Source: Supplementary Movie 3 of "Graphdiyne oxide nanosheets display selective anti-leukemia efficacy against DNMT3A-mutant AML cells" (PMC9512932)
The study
The authors test carbon nanomaterials on human acute myeloid leukemia (AML) cell lines with or without mutations in the DNA methyltransferase gene DNMT3A, and examine effects on cell survival, adhesion and the actin cytoskeleton. Two sheet-like materials are compared: graphdiyne oxide (GDYO) and graphene oxide (GO).

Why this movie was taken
It is one of a set of live recordings of PBS-, GDYO- and GO-treated cells. This one shows the DNMT3A-mutant line OCI-AML3 treated with GO. The cells express Lifeact-tdTomato, a fluorescent label for F-actin, and were attached to fibronectin-coated glass-bottom dishes overnight. The methods describe TIRF imaging every 10 min over 48 h, with GO added at time zero. The single-panel view appears to be a false-colour intensity map, probably from blue (low) to yellow (high), but no colour key is given. The file has 40 frames, about 17 distinct, with no visible clock or scale bar, so the real time per frame is uncertain.

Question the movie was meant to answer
Does the F-actin signal in an OCI-AML3 cell change in level or distribution during GO treatment, or does it stay the same?

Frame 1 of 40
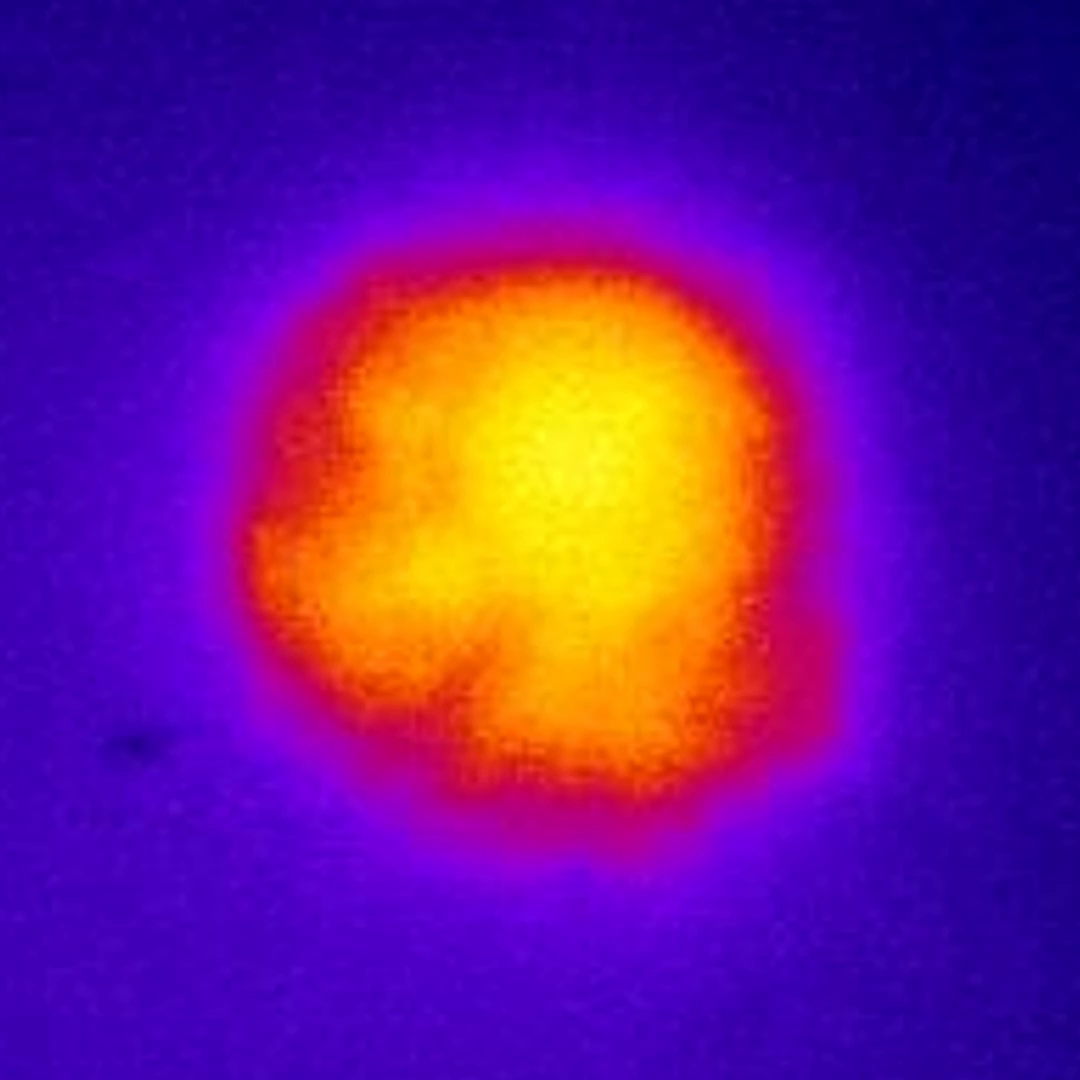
The subject is a single OCI-AML3 leukemia cell, which carries a DNMT3A mutation, held on fibronectin. In cells of this kind, integrins such as α4β1 and α5β1 grip fibronectin and connect through talin and vinculin to actin. Filaments constantly assemble, contract with myosin II and turn over, which supports the cortex, small protrusions and adhesion. Lifeact-tdTomato binds these filaments loosely, so its brightness follows F-actin, although unbound probe and cell thickness also contribute. The experiment asks whether graphene oxide sheets, which could touch the membrane or adhesion receptors, disturb this network.

At the start the cell is intact and rich in Lifeact signal, presumably close to when GO was added. It is compact and roughly round, as expected of a blast that attaches without spreading widely. The signal is strongest in a broad, off-centre zone and falls toward a dimmer margin, with a lobe on one side and a shallow notch beside it. That uneven outline probably reflects local ruffling or blunt protrusion. No stress fibres or discrete adhesion sites are resolved, and the surrounding haze suggests out-of-focus light, so the central peak may partly reflect cell thickness rather than denser basal actin. This is the baseline for judging later change.

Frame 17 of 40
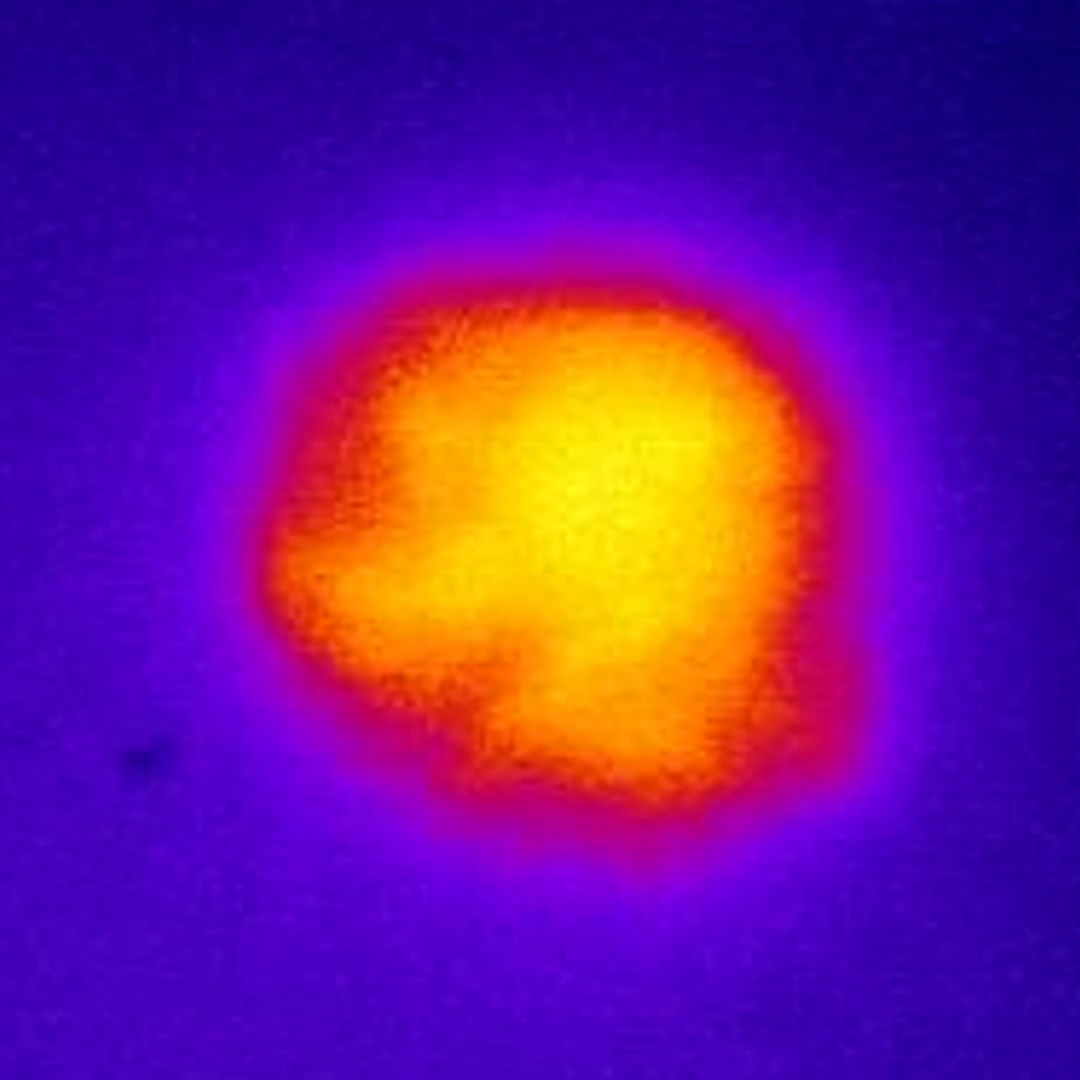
The leukemia cell shows the same F-actin network and overall shape as at baseline, with no sign of collapse, blebbing or loss of Lifeact signal. Peak brightness is similar, the strongest signal is still off-centre, and the lobe and notch persist. The frames in between only repeat the first one, so this compares two moments, and whatever the cell did between them is unseen. Actin filaments in living cells usually turn over within seconds to minutes, so the matching shape probably reflects balanced assembly and disassembly, although Lifeact brightness alone cannot measure turnover.

The change is modest: the margin opposite the lobe moves outward more than the lobe side follows, while the upper margin draws in, so the cell becomes slightly broader and shorter with almost unchanged area. The lobe looks narrower. Part of the displacement is drift, since the dark speck beside the cell also shifts, but the cell moves farther sideways than the speck. If the speck is fixed to the glass, the cell has crept or leaned a little, probably through small cortical protrusions and adhesion adjustment. So far, GO exposure brings no obvious actin loss here.

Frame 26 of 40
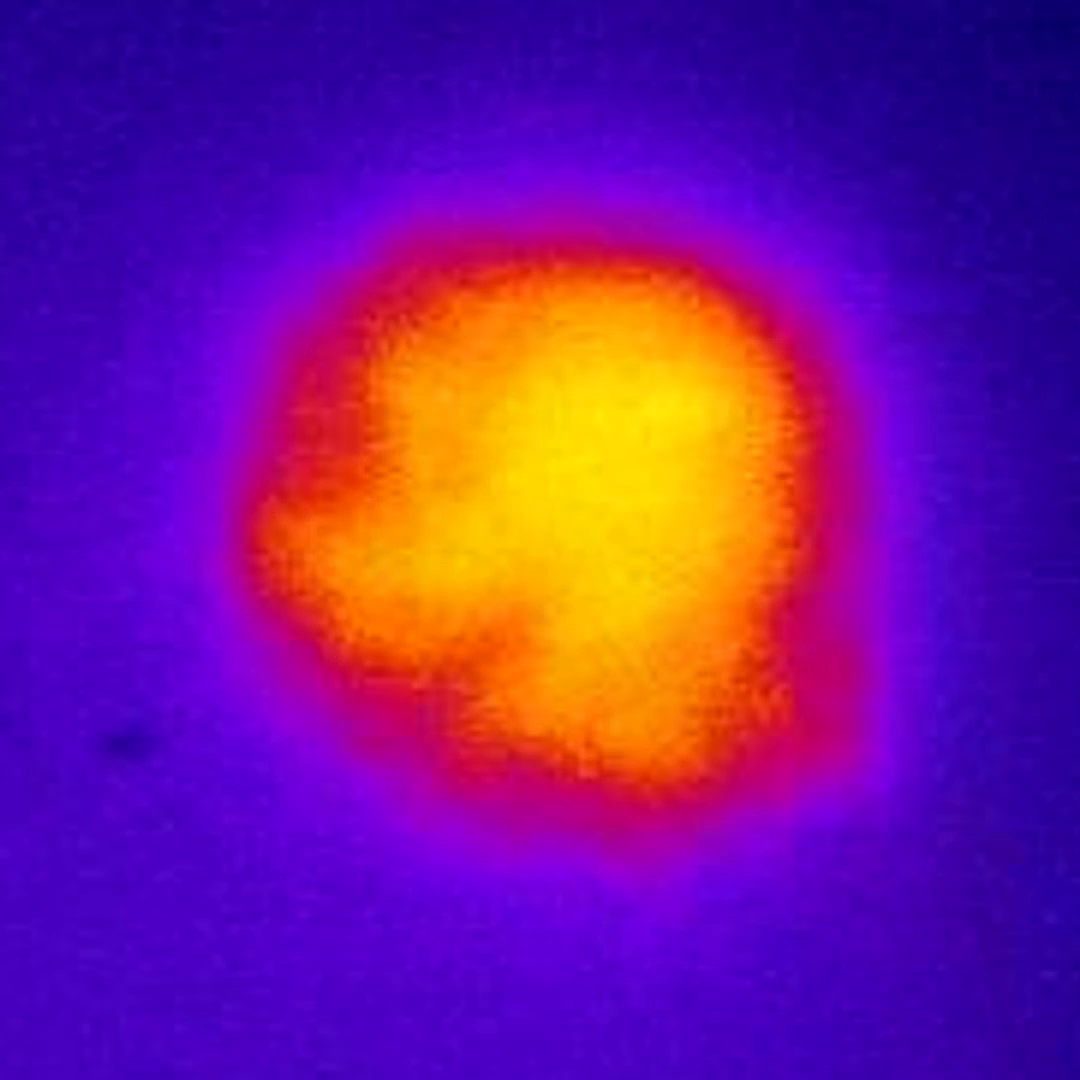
The leukemia cell still has a continuous F-actin network under GO, and between these two distinct images it spreads slightly. Beyond the drift shared with the neighbouring speck, the upper margin and the margin opposite the lobe both advance, while the lobe tip and lower margin mostly stay in place, so the cell's footprint grows by several percent. Small protrusions on those sides, with new or adjusted adhesion, could do this; it is edge growth rather than migration.

The indentations flanking the lobe look sharper, so the lobe stands out more from the body. Local cortical contraction by myosin II, or a small loss of filaments between the lobe and body, could do this, as could a slight change in focus.

The Lifeact peak is slightly dimmer and the very brightest zone is smaller, but it keeps its off-centre position. Photobleaching, focus or cell thinning as it spreads could explain that as readily as less F-actin. The cell shows no blebbing, shrinkage or detachment, so there is still no clear sign that GO is dismantling its actin.

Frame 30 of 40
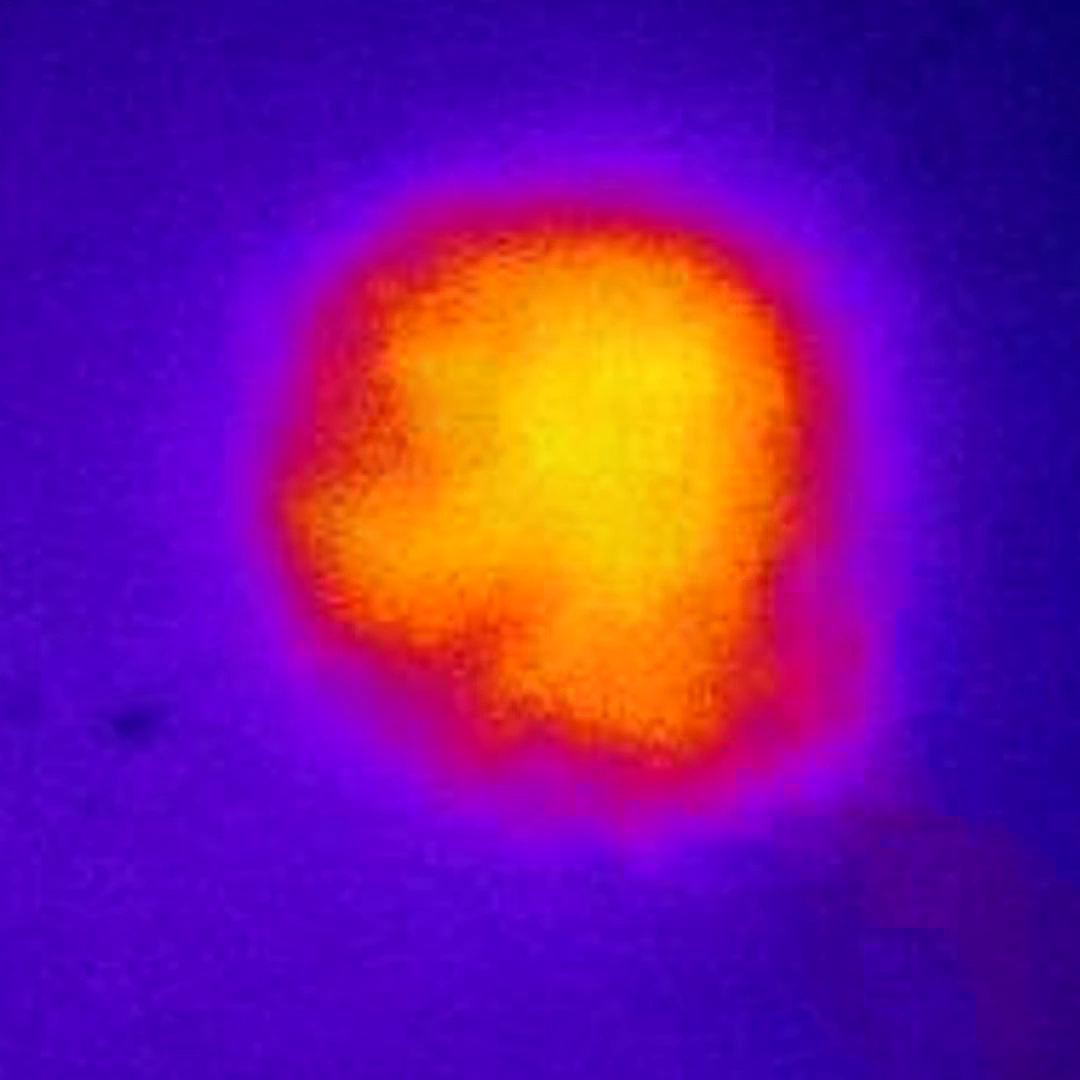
The leukemia cell draws itself in slightly while keeping its F-actin network. The lobe pulls back toward the body by more than the drift shared with the neighbouring speck, and the opposite margin also moves inward, so the Lifeact-rich area narrows. Most of the loss of footprint, nearly a tenth, comes in one early step, when the upper margin also draws in; that margin then moves out again, while the smaller footprint holds. Weaker adhesion, actomyosin contraction of the cortex, or both could cause the retraction, but no adhesion marker separates them. The narrowing fully undoes the earlier broadening, which fits a cell that extends and retracts in place.

The F-actin signal dims slightly at its peak and in the body beyond the notch, without becoming more concentrated in the off-centre zone. That could mean modest filament loss, thinning, bleaching or a focus change. The peak remains strong, the lobe and notch persist, and no blebs appear, so general actin collapse under GO remains unsupported. The faint, blocky patch outside the cell is probably a compression effect, not a protrusion.

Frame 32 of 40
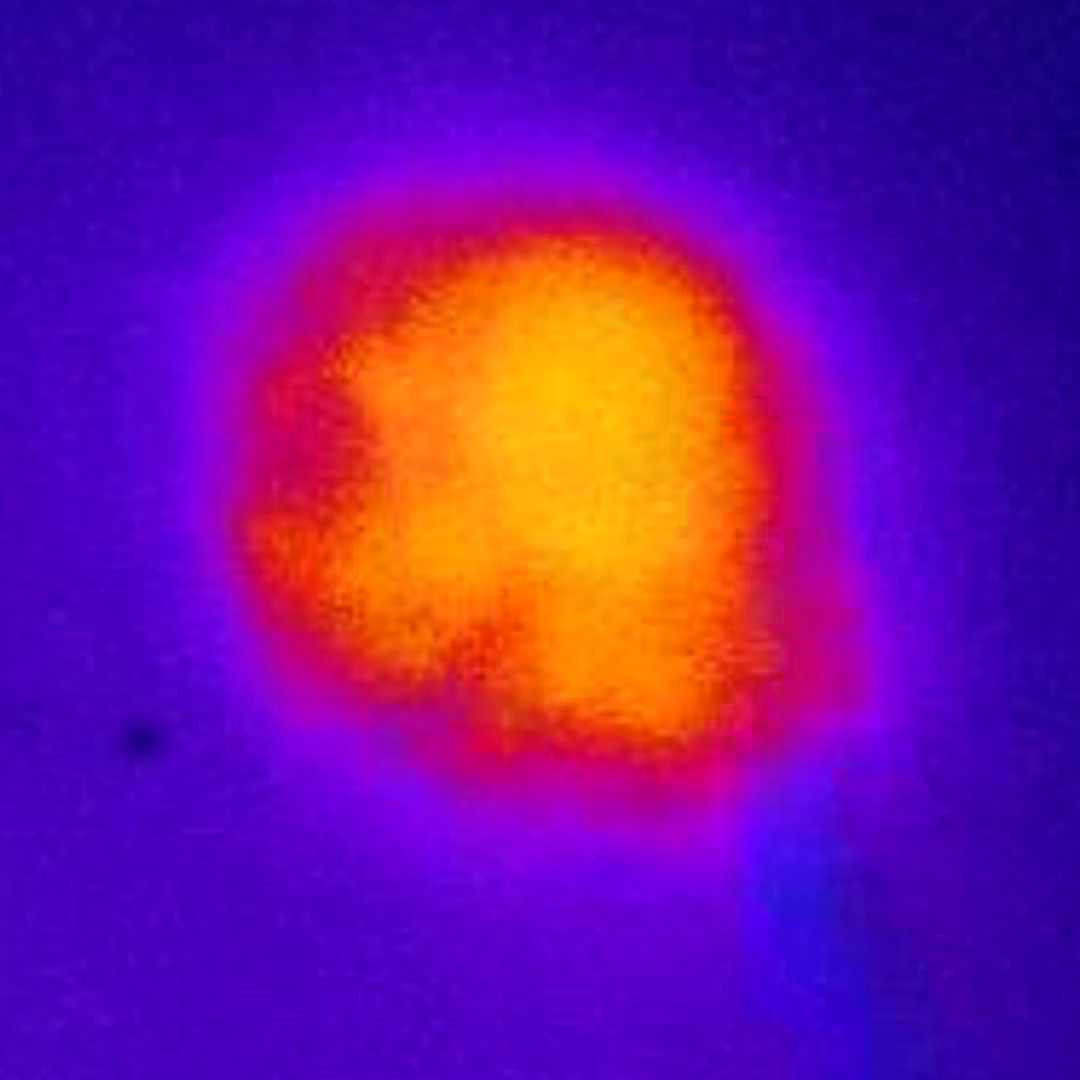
The leukemia cell draws in, then leans toward its lobed side. The Lifeact-rich area first shrinks, mainly from the edge opposite the lobe and the top and bottom margins, while the lobe tip holds. The lobe and the margin around it then advance. The neighbouring speck barely moves sideways, so this is more than drift. The dim skirt opposite the lobe follows only weakly and comes to a corner, as if that edge is still held to fibronectin. Contraction at one side with actin-driven protrusion at the other could produce this, but adhesion was not labelled.

The F-actin signal also dims at its peak early in the interval and does not recover, while the notch above the lobe becomes a wider, fainter zone. This could reflect local filament loss or thinning, but focus or bleaching remains possible, especially as the speck looks sharper. With the lobe re-extending, the earlier retraction looks reversible, and the cell shows no blebbing or actin collapse under GO.

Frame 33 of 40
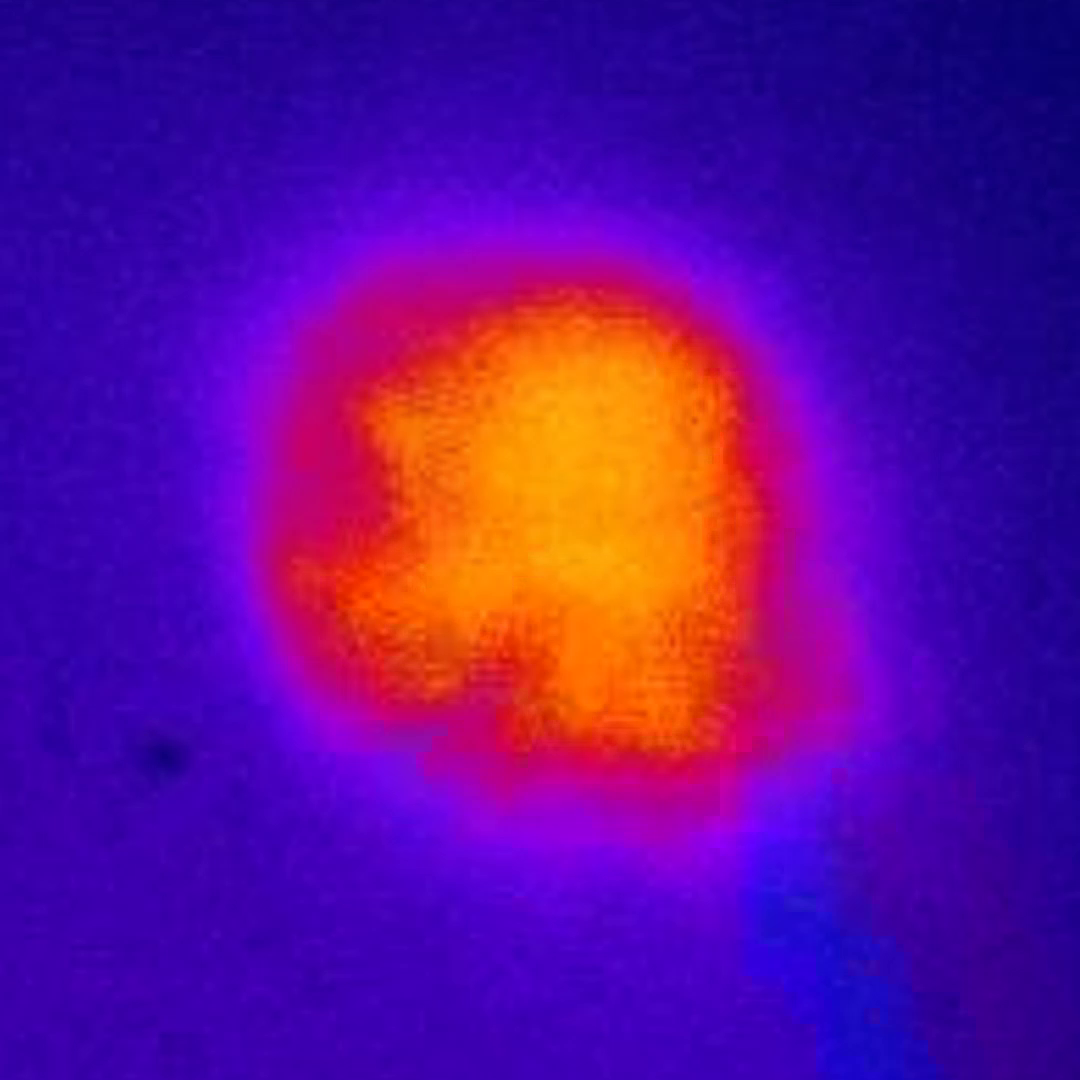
The leukemia cell contracts again, mainly from the upper margin and the margin opposite the lobe. There the dim outline and the Lifeact-rich zone both move inward by much more than the drift shared with the speck, so these edges have probably pulled back rather than only faded. The skirt near its corner draws in too, which weakens the idea that it is firmly held to fibronectin, although compression blurs it. The lobe gives up a little of its recent advance, and the lower margin mostly follows the drift. Uneven adhesion could explain this, with myosin II drawing in the more weakly held edges, though a change in cell height or tilt could look similar.

F-actin signal falls across the cell, and the clefts on both sides of the lobe cut deeper into the bright area. The surrounding haze dims too, so bleaching, focus or illumination may contribute, and filament loss is not established. The footprint and peak signal are now each about a fifth below baseline on the display scale, but the cell keeps a continuous, off-centre Lifeact-rich zone without visible blebbing. Whether this contraction reverses, as the lobe's earlier one did, is still open.

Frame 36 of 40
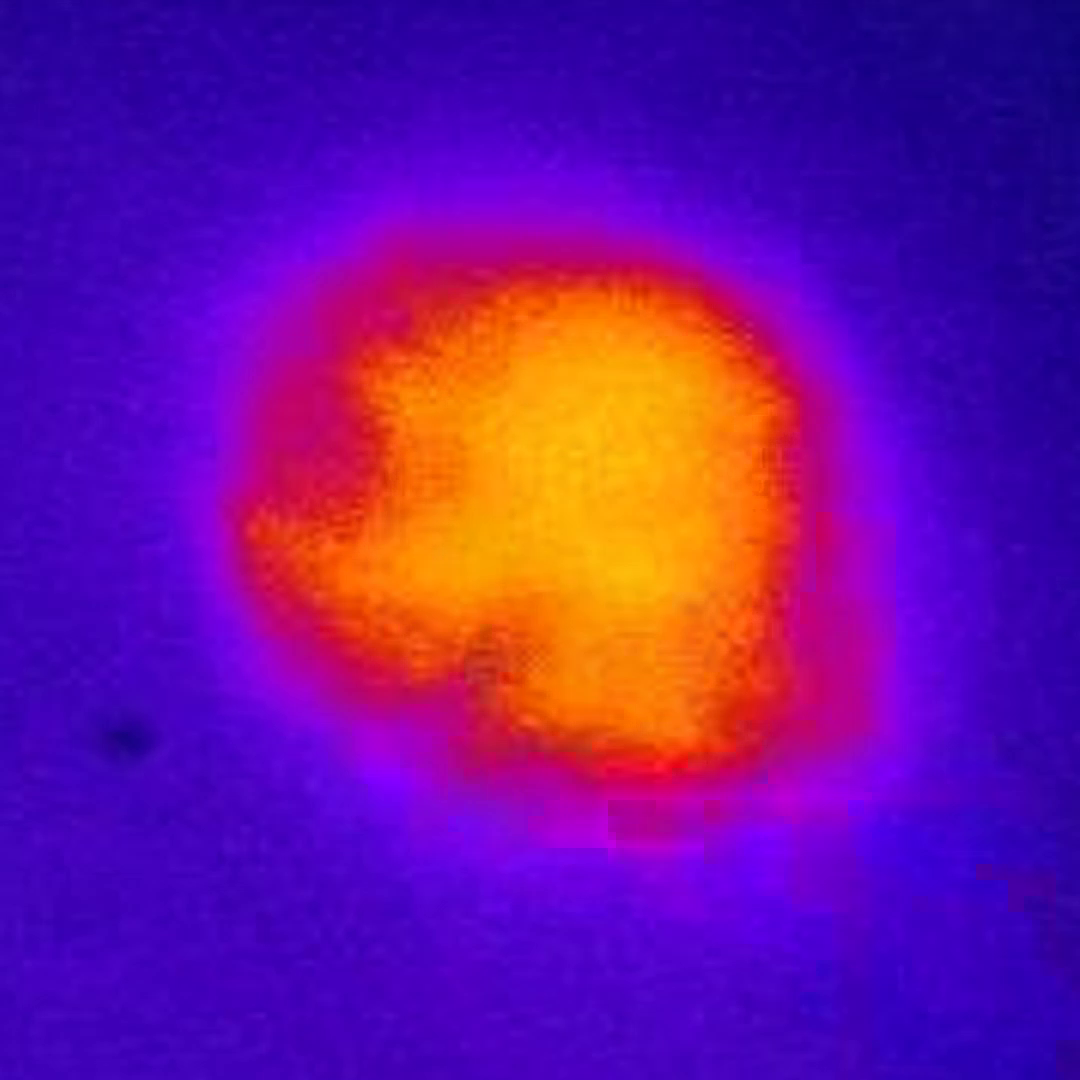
The leukemia cell re-expands, so the contraction seen earlier proves at least partly reversible. At first it shifts away from the lobe without growing: the lobe side draws in, the margin opposite it moves out, and the Lifeact-rich zone brightens and spreads toward that margin. Most of the expansion comes in the last step, when the margin opposite the lobe advances against the drift shown by the speck. The outer margin on the lobe side then also moves back out, and the lobe grows to a point near the cell's edge. The upper margin, which had pulled in strongly, regains little, so the cell spreads mainly in width. Renewed assembly, with relaxed myosin II tension, could drive this, though flattening or tilt could look similar.

The F-actin signal partly recovers at its peak and in the lobe, returning to about its level before the last contraction but staying clearly below baseline. The lower cleft partly fills, but the upper notch reopens. Photobleaching alone therefore does not explain the latest dip, although it could contribute to the longer decline, and the surrounding haze brightens too, so focus or illumination may play a part. The cell still looks able to remodel its actin under GO.

